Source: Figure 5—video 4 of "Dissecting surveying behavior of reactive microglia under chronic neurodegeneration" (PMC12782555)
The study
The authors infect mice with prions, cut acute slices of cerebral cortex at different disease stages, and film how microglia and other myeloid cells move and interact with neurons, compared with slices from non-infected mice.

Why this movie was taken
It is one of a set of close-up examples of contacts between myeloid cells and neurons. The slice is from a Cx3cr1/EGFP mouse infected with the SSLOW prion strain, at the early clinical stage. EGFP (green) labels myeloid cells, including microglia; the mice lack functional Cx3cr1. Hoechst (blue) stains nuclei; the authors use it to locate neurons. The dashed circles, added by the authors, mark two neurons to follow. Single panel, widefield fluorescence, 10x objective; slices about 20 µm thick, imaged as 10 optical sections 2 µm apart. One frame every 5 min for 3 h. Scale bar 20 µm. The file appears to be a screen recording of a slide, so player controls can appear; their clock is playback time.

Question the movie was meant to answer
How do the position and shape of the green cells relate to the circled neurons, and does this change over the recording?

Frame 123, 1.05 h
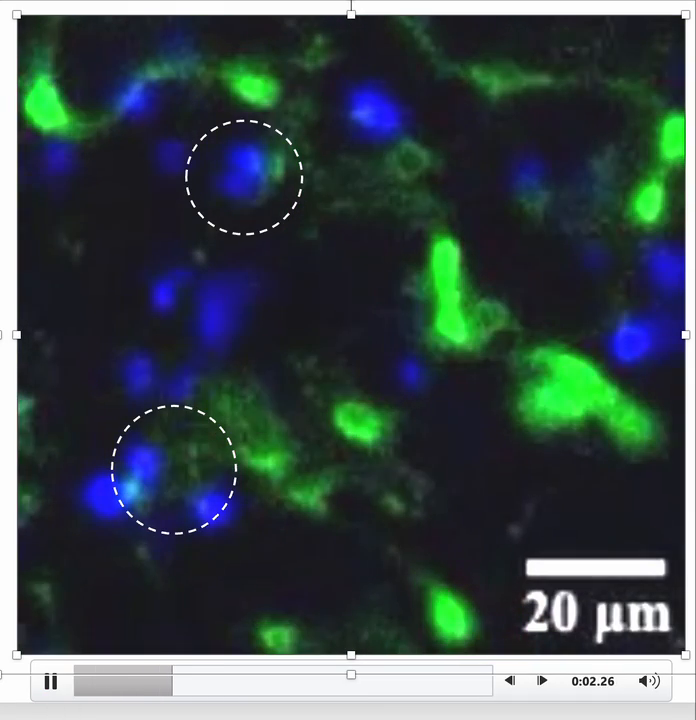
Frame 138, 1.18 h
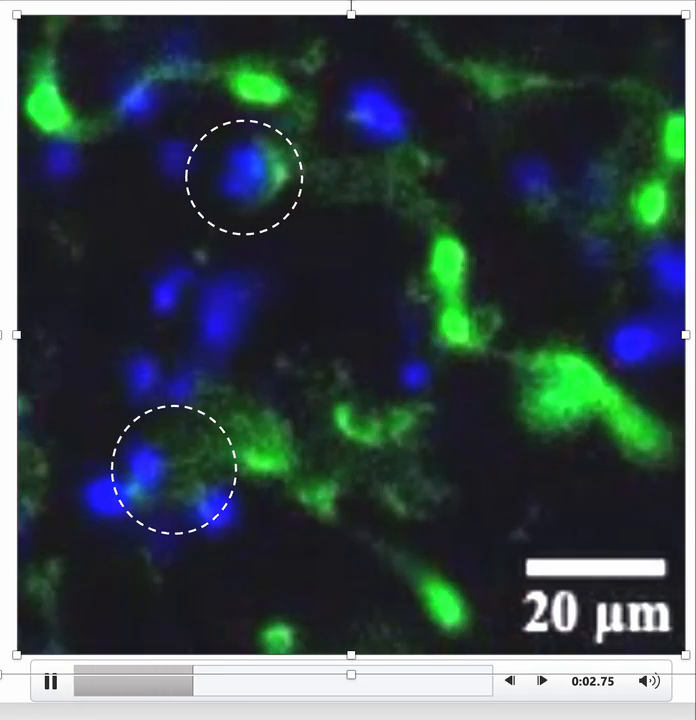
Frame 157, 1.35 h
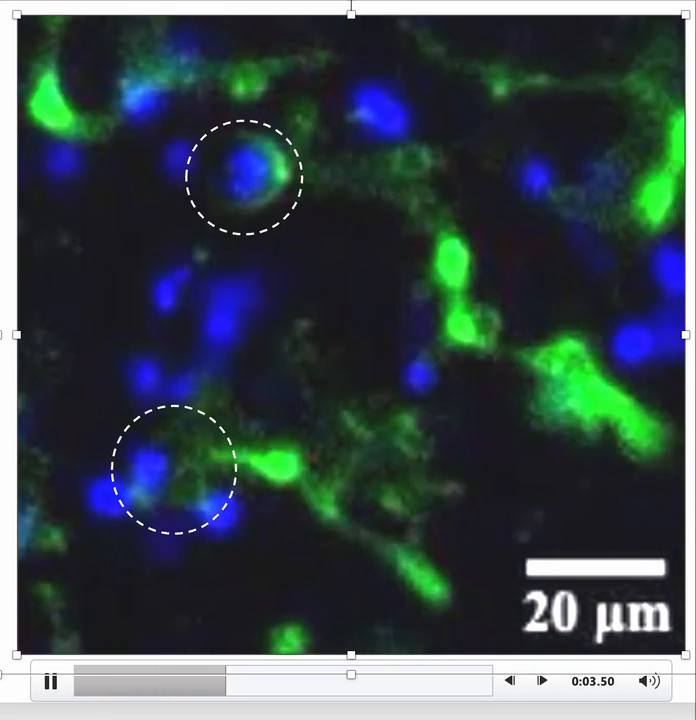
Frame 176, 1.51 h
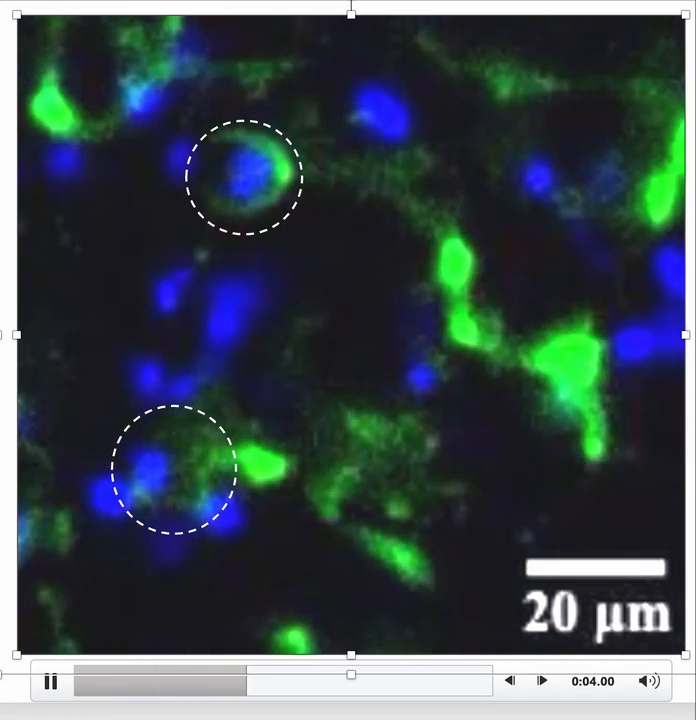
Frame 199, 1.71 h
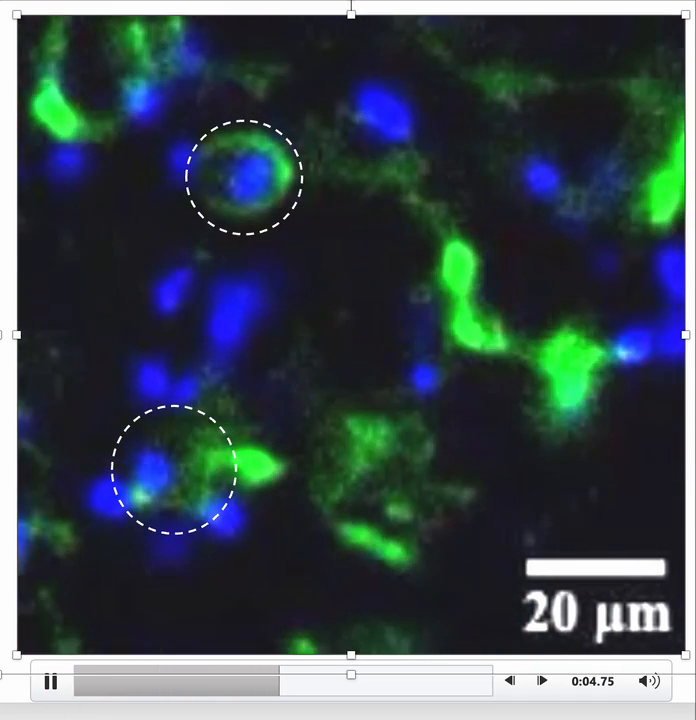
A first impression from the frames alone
EGFP grows from a one-sided strip into a stable, soma-sized ring with no myeloid cell body beside the nucleus. Frames: the circle holds almost no EGFP at first. A strip appears on one side of the nucleus at 1.05 h, lengthens to an arc by 1.35-1.51 h, nearly closes by 1.71 h and keeps a diameter of about 14 µm to the end. The first-contacted side stays brightest. Background knowledge: fixed SSLOW cortex mostly shows partial encirclement. Inference: the film catches a wrap forming and then being held. The long hold without shrinkage does not look like progressive engulfment. The plane is single and the neuronal membrane is unlabelled, so closure and contact are not proven.

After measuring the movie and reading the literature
Microglial material closes around a neuron, then holds
In one prion-infected mouse brain slice, green myeloid-cell material first touches one side of a presumed neuron, spreads round both flanks into a nearly complete outline within about an hour to an hour and a half, and stays for at least the last hour, which is the full envelopment that the authors themselves report.

In prion-infected cortex, reactive microglia press against neuronal cell bodies. The first reader saw one such contact grow from a strip to a ring. What cannot be tested here comes first: whether the wrap is closed above and below, whether membranes touch, and whether the target is a neuron. The optics are widefield, no stack is available and Hoechst alone marks the target.

In the image plane the growth is real. Around this one nucleus there is almost no EGFP for 45 min. A strip appears on the right and spreads along both flanks; the share of outline above 60 grey levels is 0.26 at 50 min, 0.74 at 90, 0.90 at 105 and 1.00 from 135 to 195. The order of growth holds at four thresholds, but at 100 grey levels the ring never exceeds 0.90: the far side is dim. The outer edge is near 14 µm, the midline near 10 µm, and the first side stays brightest. Times come from 40 counted images.

Focus drift explains this poorly: neighbours keep their sharpness, and the ring spreads by angle at about constant size. The nucleus lay there without EGFP for 45 min, so it is not the green cell's own.

One part of the claim fails. A bright green body sits about 11 µm above the ring at 45-75 min, then fades, and a sheet from a cell about 30 µm to the right reaches the circle earlier, at 20-35 min. The right-hand cell is the likelier owner, but the signal budget goes against a simple transfer.

Gradual closure repeats in two of five other movies and in the lower circle here. In Figure 5-video 3 the ring holds about 50 min and retracts. No nucleus of the non-infected movie passes the ring test, which still finds this ring at the control's pixel size. The 60-90 min hold is too short to rule out slow engulfment, and the nucleus shifts 2-3 µm within the ring.

None of this is new in kind. The movie's legend says two cells fully envelop neurons, and the text says contacts are sustained, may become full and need not end in phagocytosis. The group's fixed-tissue paper finds full encirclement under 1% and credits the soma. A wrap held by a distant cell would differ, but this is one ring of four and needs the raw stack. The finding is real in the plane, mostly well read, and already reported.

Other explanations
1. Pre-existing shell drifting into focus, about 10%. For: ten sections taken, the display is not stated as plane or projection; Hoechst brightens early. Against: spread by angle from one side, constant size once formed, flat sharpness. The deciding test, the raw stack, cannot be run here.
2. Green material only over or under the soma as the whole account, about 8%. For: widefield, 10x. Against: dark interior, rim over 3 times centre late on.
3. The nucleus is the myeloid cell's own, under 3%. Against: EGFP-free in place for 45 min.
4. Early phagocytosis of a dying cell, about 20% as to outcome (can coexist with the main account). For: small bright nucleus that shifts 2-3 µm inside the ring against the local drift. Against: ring and nuclear area do not shrink (about 1350-1500 px from 60 min, Hoechst saturated).
5. Display scaling or repeated frames: rejected.

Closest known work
PMC12782555 (source, opened): the same event, reported as sustained, often reversible full envelopment. Left over: angular time course, and which cell supplies the ring.
PMC11601909 (nearest other paper, opened at passages): fixed prion-infected cortex, mostly partial envelopment, under 1% of neurons fully encircled, done by microglial soma rather than extended pseudopodia. Same contact; static, and here no body abuts the ring after about 80 min.
PMC13365027 (opened at passages): live slices of aged mice, mobile microglia, no increase in envelopment.
PMC4553390, PMC9674339 (abstracts only): zebrafish engulfment of dying neurons; similar act, different target and setting.

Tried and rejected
Focus drift as cause. Own-nucleus reading. Mass balance to name the owner: inconclusive and partly against the right-hand cell; the upper body's loss (348 to 24 thousand) matches only partly in time. Fixed-centre coverage on Fig 5-video 5 was off the ring, so judged by eye; on Fig 5-video 3 it stays at 1.00 during retraction because the bright body fills the area, so retraction was judged by eye. Automatic nuclear sizes for Fig 5-video 5 misread the scale bar and are not used. First array load failed.

